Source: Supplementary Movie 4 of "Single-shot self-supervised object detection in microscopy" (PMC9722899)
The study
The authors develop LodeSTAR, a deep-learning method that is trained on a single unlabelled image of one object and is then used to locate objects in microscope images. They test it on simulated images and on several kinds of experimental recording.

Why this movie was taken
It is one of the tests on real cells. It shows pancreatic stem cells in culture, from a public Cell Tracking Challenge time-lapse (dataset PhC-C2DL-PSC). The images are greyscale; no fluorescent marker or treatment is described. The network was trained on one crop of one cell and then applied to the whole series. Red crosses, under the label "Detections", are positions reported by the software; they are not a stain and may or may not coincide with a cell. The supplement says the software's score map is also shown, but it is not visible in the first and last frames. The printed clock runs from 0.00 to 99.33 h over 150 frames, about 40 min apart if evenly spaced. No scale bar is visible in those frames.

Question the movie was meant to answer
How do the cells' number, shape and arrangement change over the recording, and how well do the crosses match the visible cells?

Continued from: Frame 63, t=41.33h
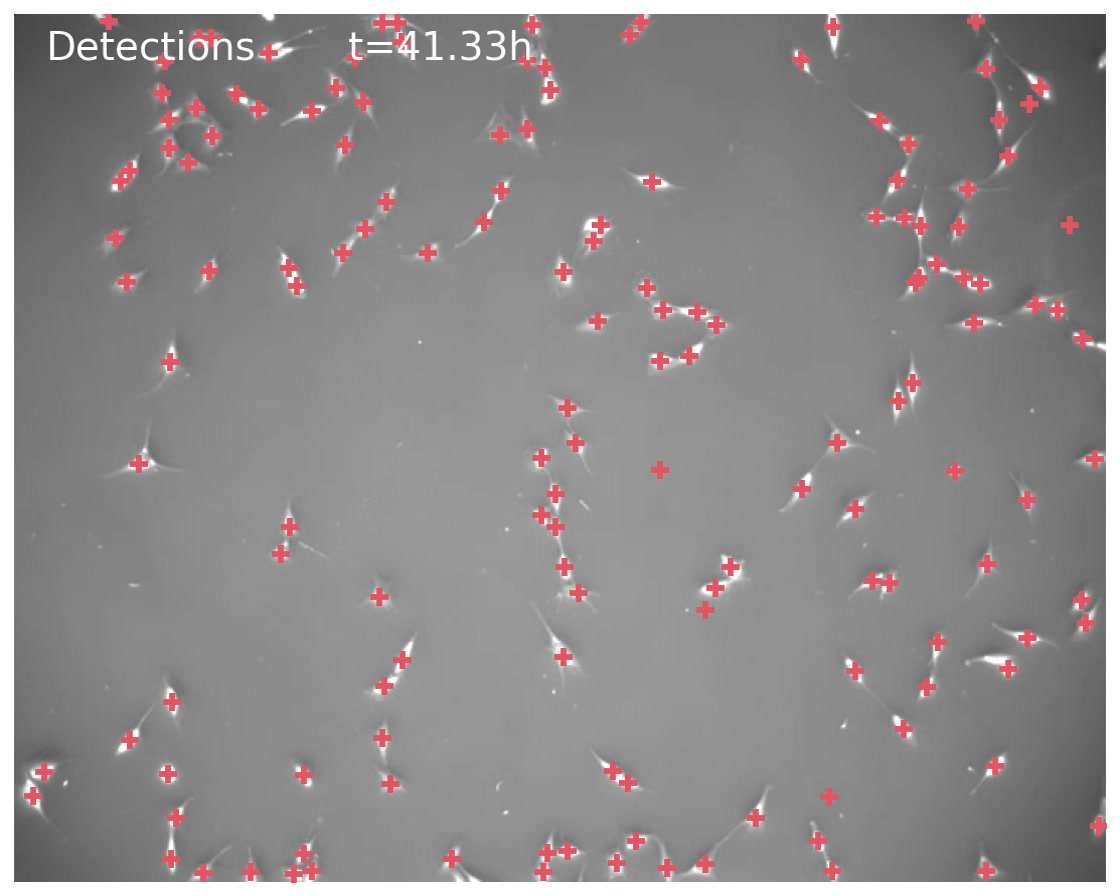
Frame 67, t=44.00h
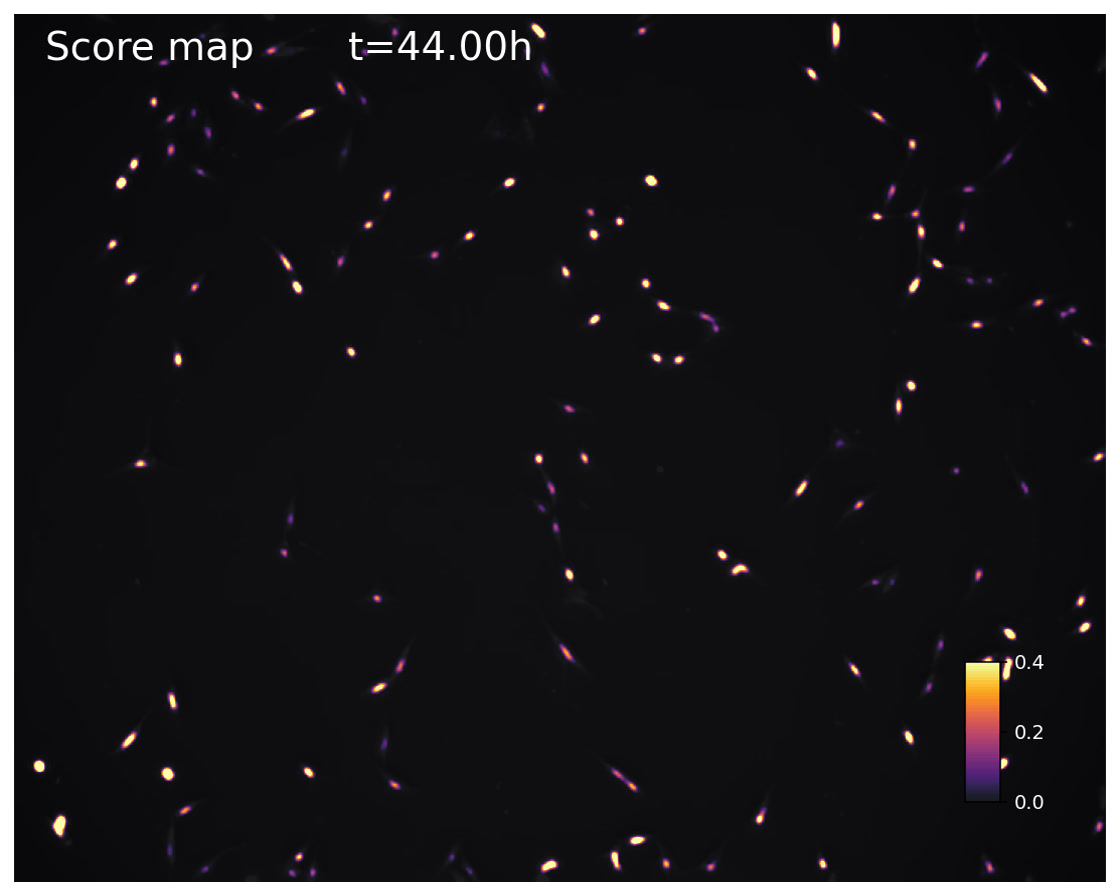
More cells are rounding and dividing, while existing groups loosen slightly. Right of centre, the contracted, lobed cluster opens into three bodies by 42.67 h, which makes division of one partner more likely than death; by 44.00 h they have shifted again, into one peak and one curved, probably merged peak. The upper-centre pair likewise becomes three, probably because its bright upper cell divided. In the lower right, two neighbours shorten their long processes and turn compact by 42.67 h, a genuine retraction because the phase image is still visible; probably they are nearing mitosis. In the lower left, two neighbours move apart as large, compact peaks.

A round peak appears on bare substrate left of centre between 43.33 and 44.00 h, too fast for the slow travel seen so far; probably a floating cell or debris. One supposedly empty site at the right shows a small round object at 42.00 and 43.33 h, so that cross was not wholly spurious. The other fixed empty sites score almost nothing.

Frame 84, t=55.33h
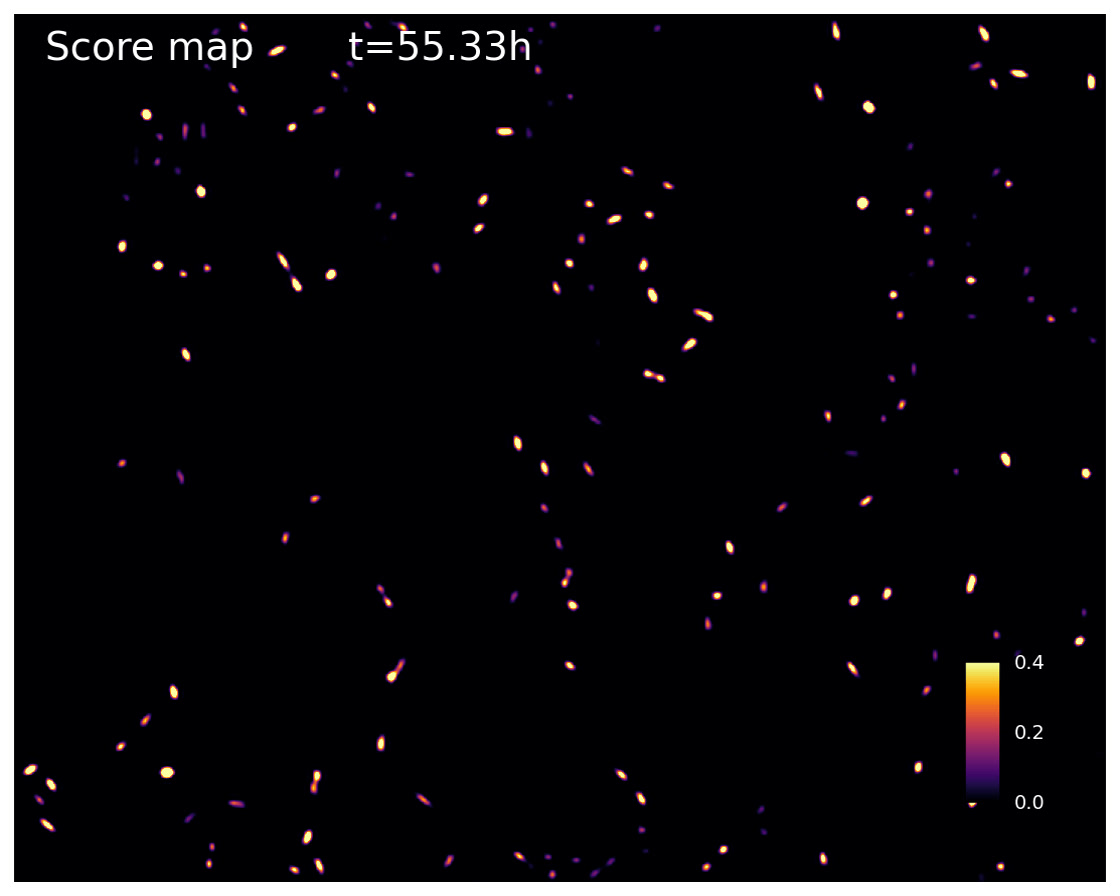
Proliferation continues to fill in existing groups, and the daughters now drift apart enough to loosen them. In the lower left, the two large, compact cells become four by 46.00 h, so their bulk was probably mitotic rounding; an elongated neighbour is two by 53.33 h. Right of centre, one cell yields a low-scoring pair by 48.00 h. The weakly scoring cell beside it becomes strongly round by 49.33 h and two by 51.33 h, after which one daughter fades again, as if cells swing from flat to thick and back around division. The lobed cluster below opens into four bodies.

Two lobes need not mean cleavage: just above centre, two separate cells close up into one lobed shape by 52.67 h, probably through migration and contact.

The compact lower-left cell stays round and fixed for all 11 hours, far too long for the mitoses seen here; arrest, poor attachment or death is likelier. The sudden peak left of centre is already gone at 44.67 h, after a single frame, supporting a floating object.

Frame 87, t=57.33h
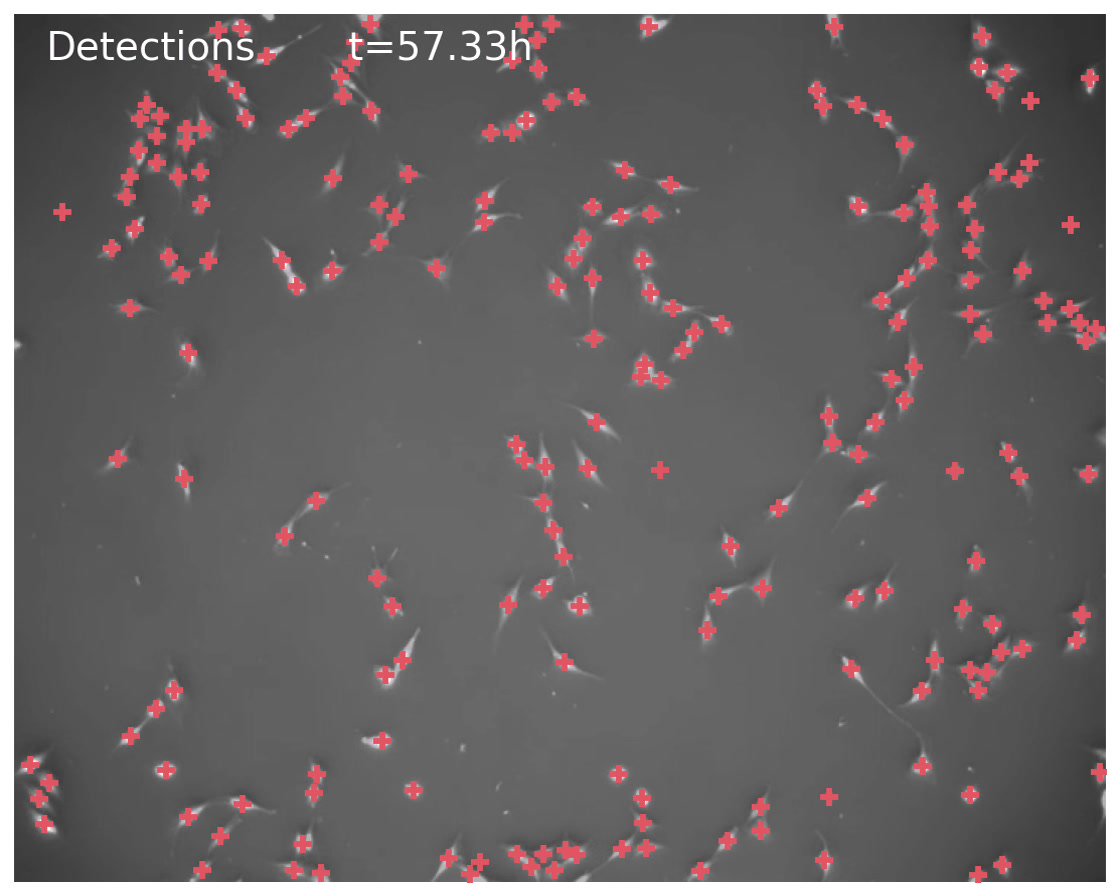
Proliferation continues in cells across the culture. In the lower right, a large elongated cell becomes two weakly scoring bodies by 56.00 h, which then separate as tapered cells, consistent with rapid cytokinesis and respreading. Farther up near the right edge, another stretches by 56.67 h and is paired by 57.33 h. In the arc just above centre, one elongated cell resolves into two by 56.00 h; its neighbour rounds, then carries two crosses, so its division is less certain.

Other cells are preparing: near the lower edge, one left of centre is still spindle-shaped at 56.67 h but compact at 57.33 h, and one just right of centre has also rounded. Both probably lost adhesions for mitosis.

A remarkably long, thin process links two lower-right cells. The same two, apparently sisters from a division near 32 h, were already joined at 41.33 h, when they lay about two and a half cell lengths apart; they are now about four apart. The process has therefore probably been drawn out as the lower cell moved away, as a protrusion, retraction fibre or persistent bridge.

The compact lower-left cell remains undivided. Crosses reach roughly 210, still inflated by double marks and several on bare substrate.

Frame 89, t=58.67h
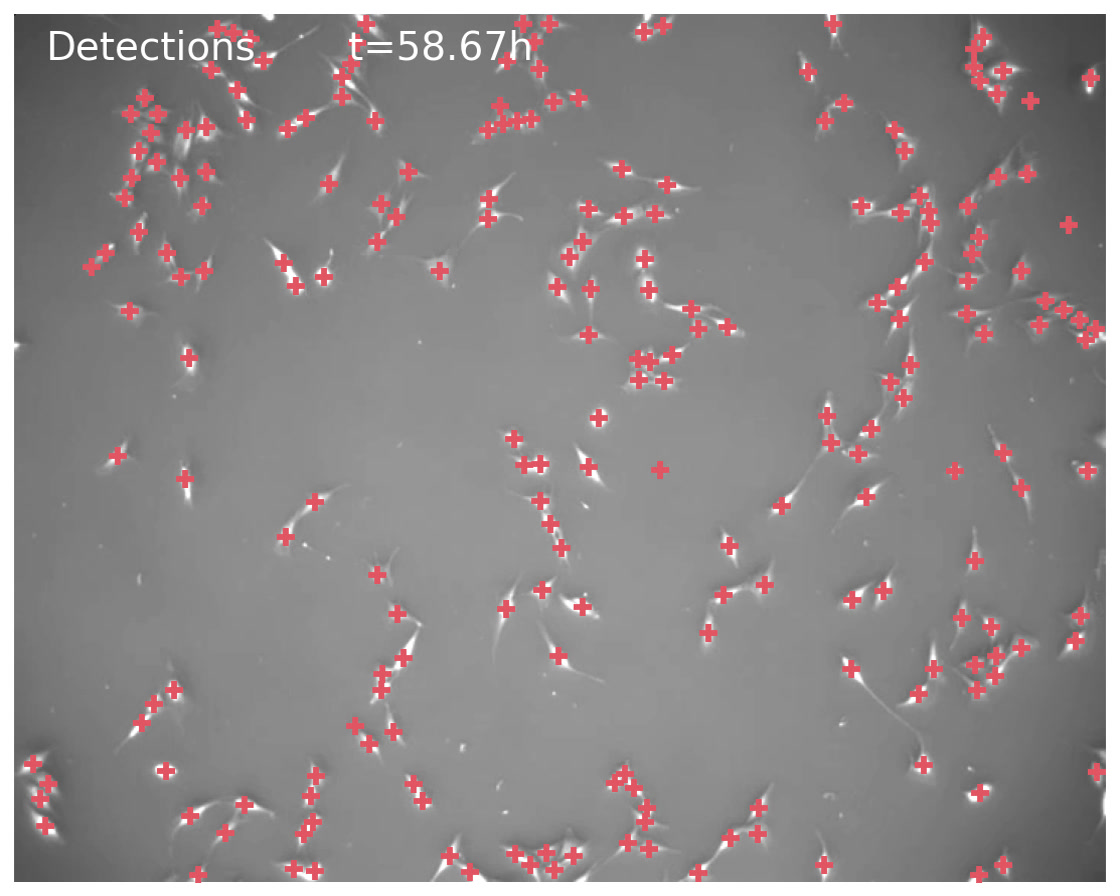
Several cells complete mitosis in these 80 min. The compact cell left of centre near the lower edge is still round at 58.00 h and is two by 58.67 h, confirming the suspected mitotic rounding. Its upper-left neighbour becomes two by 58.00 h, and one of the new bodies then reaches toward the long cell above, so respreading quickly makes new contacts. The round cell just right of centre near the lower edge and one at the upper edge also appear to divide.

Toward the right edge, the recent pair draws apart into two spindles on one axis, as expected when sisters regain traction and crawl apart. In the upper-right arc a gap opens between cells, so migration also loosens chains. Just above centre, a tapered cell becomes round by 58.00 h and stays so, probably entering mitosis.

The long process in the lower right persists, so it is more than a momentary link. Two crosses on bare substrate vanish, but others remain, and several cells still carry doubles.

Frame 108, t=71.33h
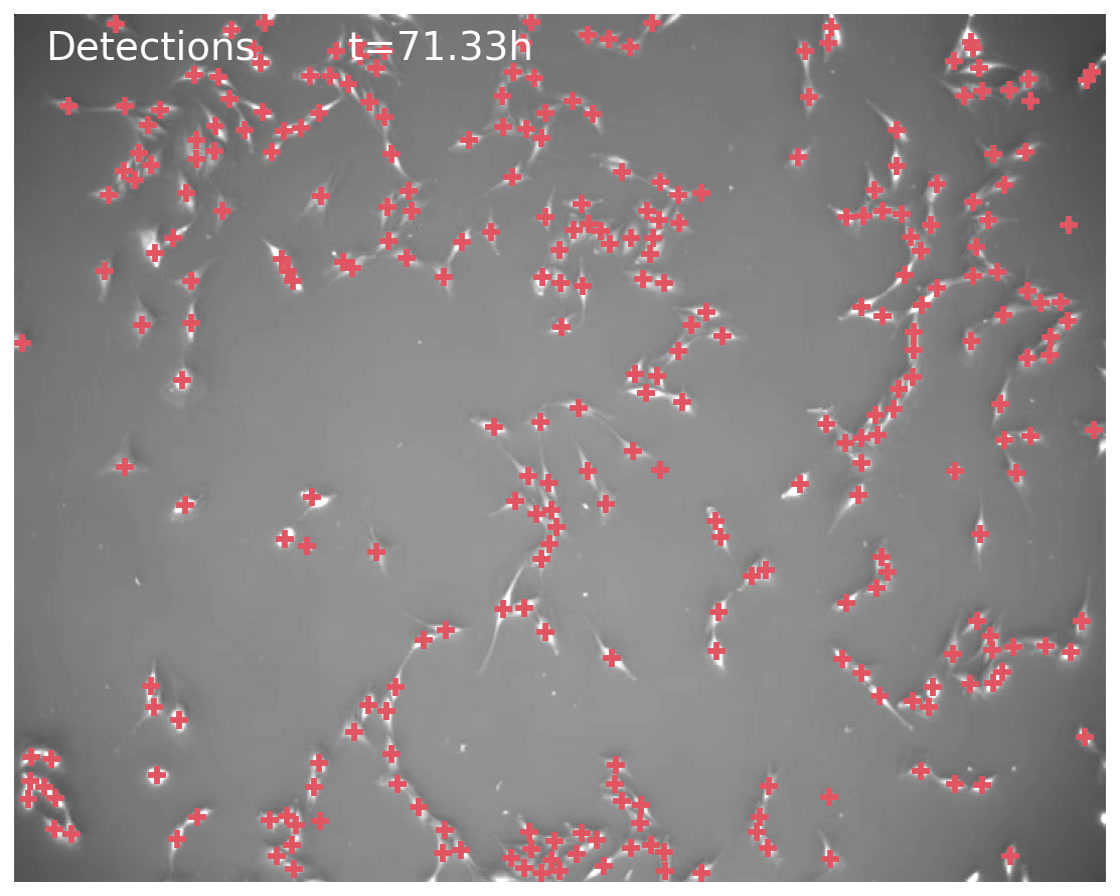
Local groups are now joining into a branched network, as division adds cells and migration and long processes close the gaps between chains. In the right-hand strand, an elongated body bridges toward its right neighbours by 67.33 h. A gap that opened below it by 65.33 h is filled again by 69.33 h, so links are remade. The central chain meets the group below by 67.33 h, and the lower-left cells form a continuous arc. Cell-cell adhesion or following along neighbours probably guides this, since large areas stay bare.

The long lower-right link survives a mitosis. Its lower cell rounds at 61.33 h and is two by 62.00 h, about 30 h after its own birth; one daughter then moves up the process and reaches the upper cell by about 66 h, so the link is shortened rather than simply lost. A retained process can thus act as a track or tether that brings a daughter back to a neighbour.

The round cell just above centre appears to become two spindles by 61.33 h, supporting mitosis. Left of centre, the linked sisters born at 38.67 h both round by 70.67 h, and the upper is two-lobed at 71.33 h; the extra cross beside them marks a drifting particle. The cell at the foot of the right-hand strand also withdraws its process and rounds.

The compact lower-left cell remains undivided. The upper-left sisters that separated at 23.33 h still lie end to end as one long body with several crosses.

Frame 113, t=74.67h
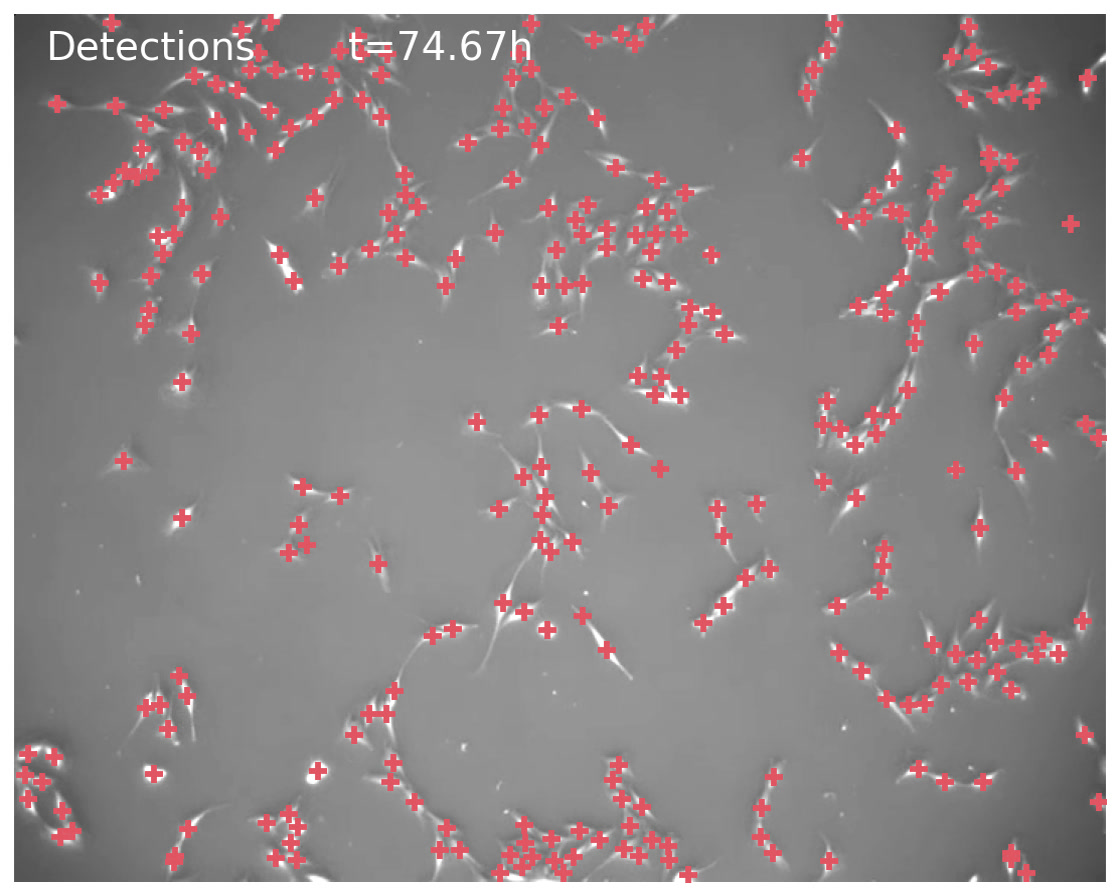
Division continues, and rapid separation of sisters is helping to close gaps. The compact bright cell left of the right-hand strand's foot becomes two by 72.00 h; the daughters crawl in opposite directions to lie about two cell lengths apart by 73.33 h, one nearing the strand and the other the pair to its left. The thin thread briefly seen between them is probably a retraction fibre or cytokinetic bridge.

Left of centre, both rounded sisters are two by 72.00 h. They were born together at 38.67 h, so each took about 33 h to divide again, nearly in step, probably because sisters inherit a similar cycle length.

In the strand, the left branch tip, already under two crosses, becomes one round body at 73.33 h and two by 74.00 h; mitosis is likely, but two cells closing up and reopening is possible. Below, one of two spindles retracts onto its neighbour by 72.67 h, they form one swollen body at 73.33 h, and two reappear by 74.00 h. The number is unchanged, so contact and overlap explain this better than division.

Near the lower edge, a long cell rounds by 74.00 h, probably for mitosis. The strand's foot meanwhile curls into a hook. The compact lower-left cell stays undivided, and the long upper-left pair drops to two crosses, one per presumed sister.

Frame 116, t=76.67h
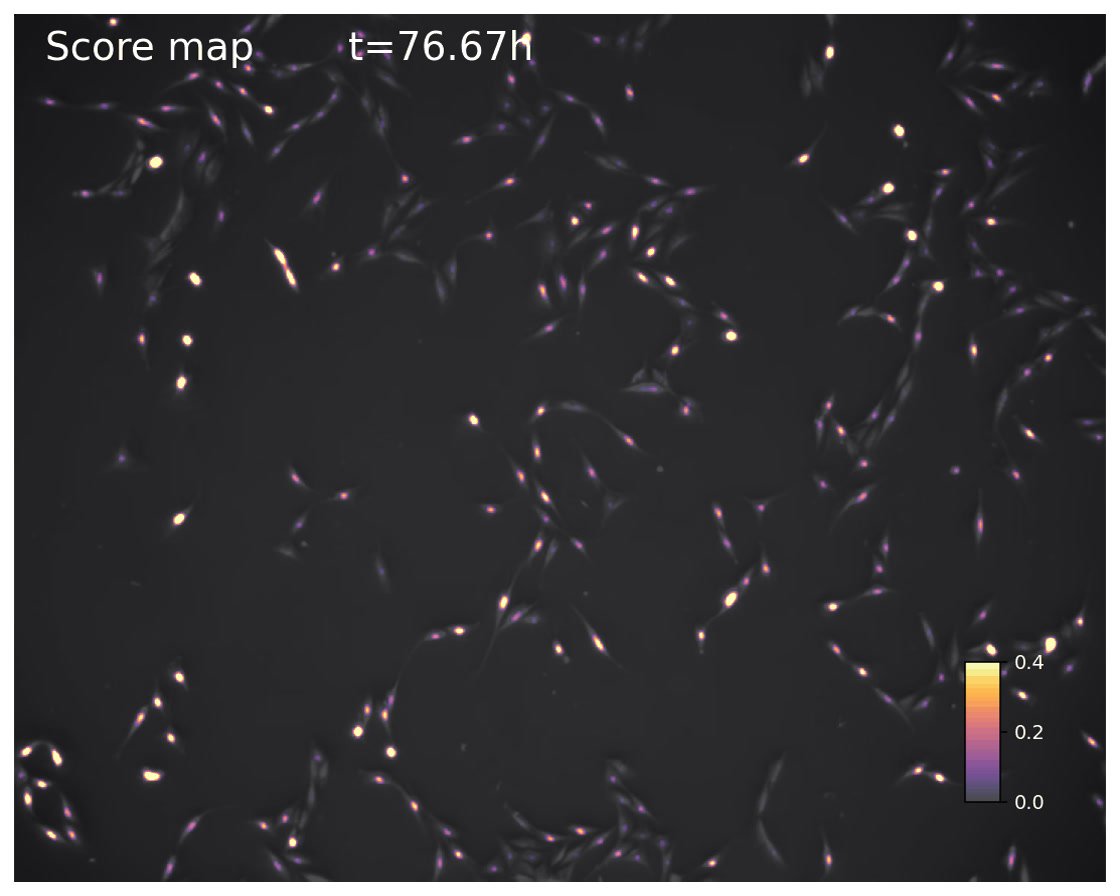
Several cells swing between flat and rounded states as proliferation continues. The cell that had rounded near the lower edge, left of centre, is marked as more than one body by 75.33 h, and slender, weakly scoring bodies lie there by 76.67 h, consistent with division and respreading within about 2 hours. Right of centre, the two cells that had overlapped draw apart again, leaving a thin process between them by 76.00 h, and the upper one thickens by 76.67 h.

At the top of the right-hand strand, a teardrop cell becomes a round peak by 76.67 h; two neighbours on the left and two cells in the lower-right cluster also become compact, probably entering mitosis, though the score map cannot confirm it.

The strand's hooked foot opens as one body moves toward the cell below, so migration keeps remodelling the network. The compact lower-left cell stays undivided.

The spindle below the central chain drops to one cross, suggesting overcounting. A three-cross chain in the lower right now shows only two peaks, but the score scale covers its third cell, so that loss means nothing.

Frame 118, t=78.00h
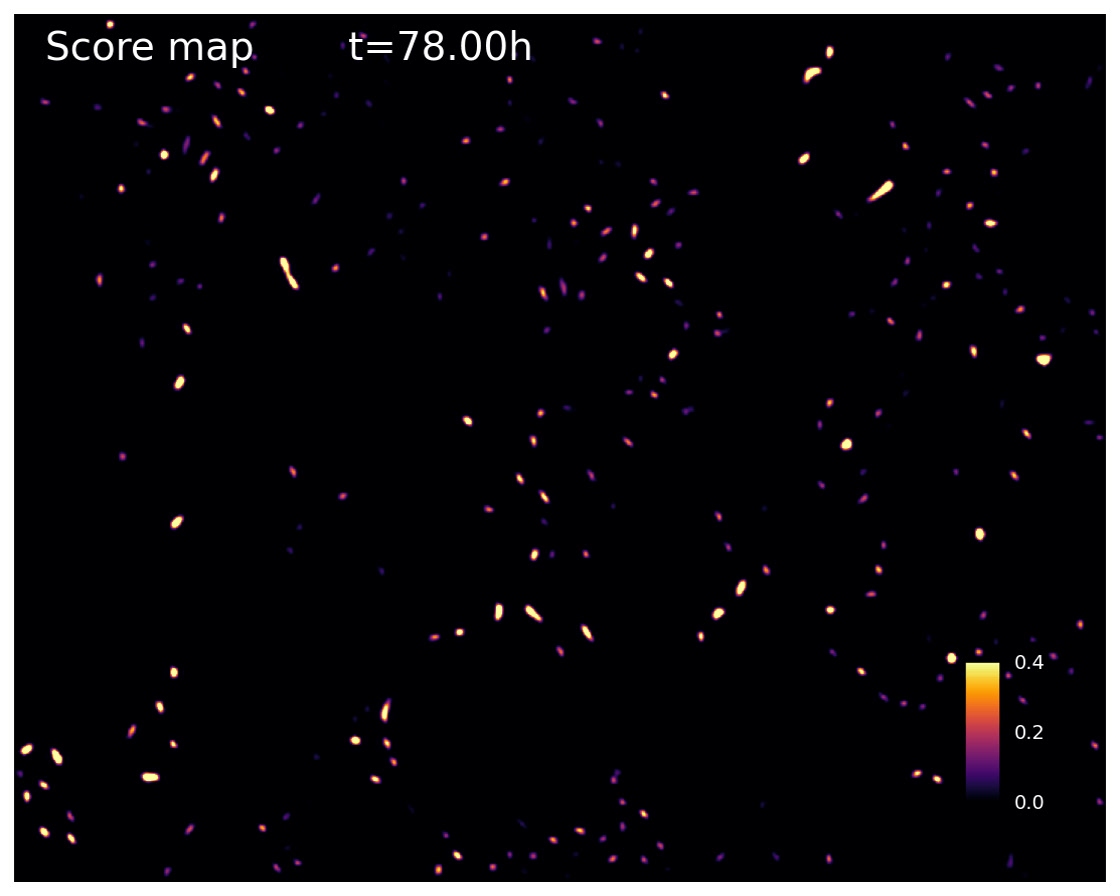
Mitotic exit and entry are happening side by side, so the population keeps expanding without a shared rhythm. Several strongly scoring, rounded cells give way to weaker, separate peaks: the uppermost one in the right-hand strand, one in the lower-right cluster by 77.33 h, and one on the left. Cytokinesis followed by rapid respreading best explains these changes, and supports the mitotic reading of the rounded cells noted at 76.67 h. A fourth strand cell stretches into an elongated body, perhaps cleaving. The round cell right of the upper-centre arc also weakens, but a neighbour could account for one of the peaks left there.

Others are entering mitosis: a body near the strand's foot is round by 77.33 h, and an isolated spindle farther right by 78.00 h. Right of centre, the two cells joined by a thin process move closer again, and the cell above them thickens, perhaps before mitosis.

The long upper-left body stays in one piece for 80 minutes. It lies where two sisters separated at 23.33 h and stayed end to end, so two cells in lasting contact is likelier than one cell in slow cleavage, although a fused pair is possible. The vanished processes reflect the fading phase image, not retraction.

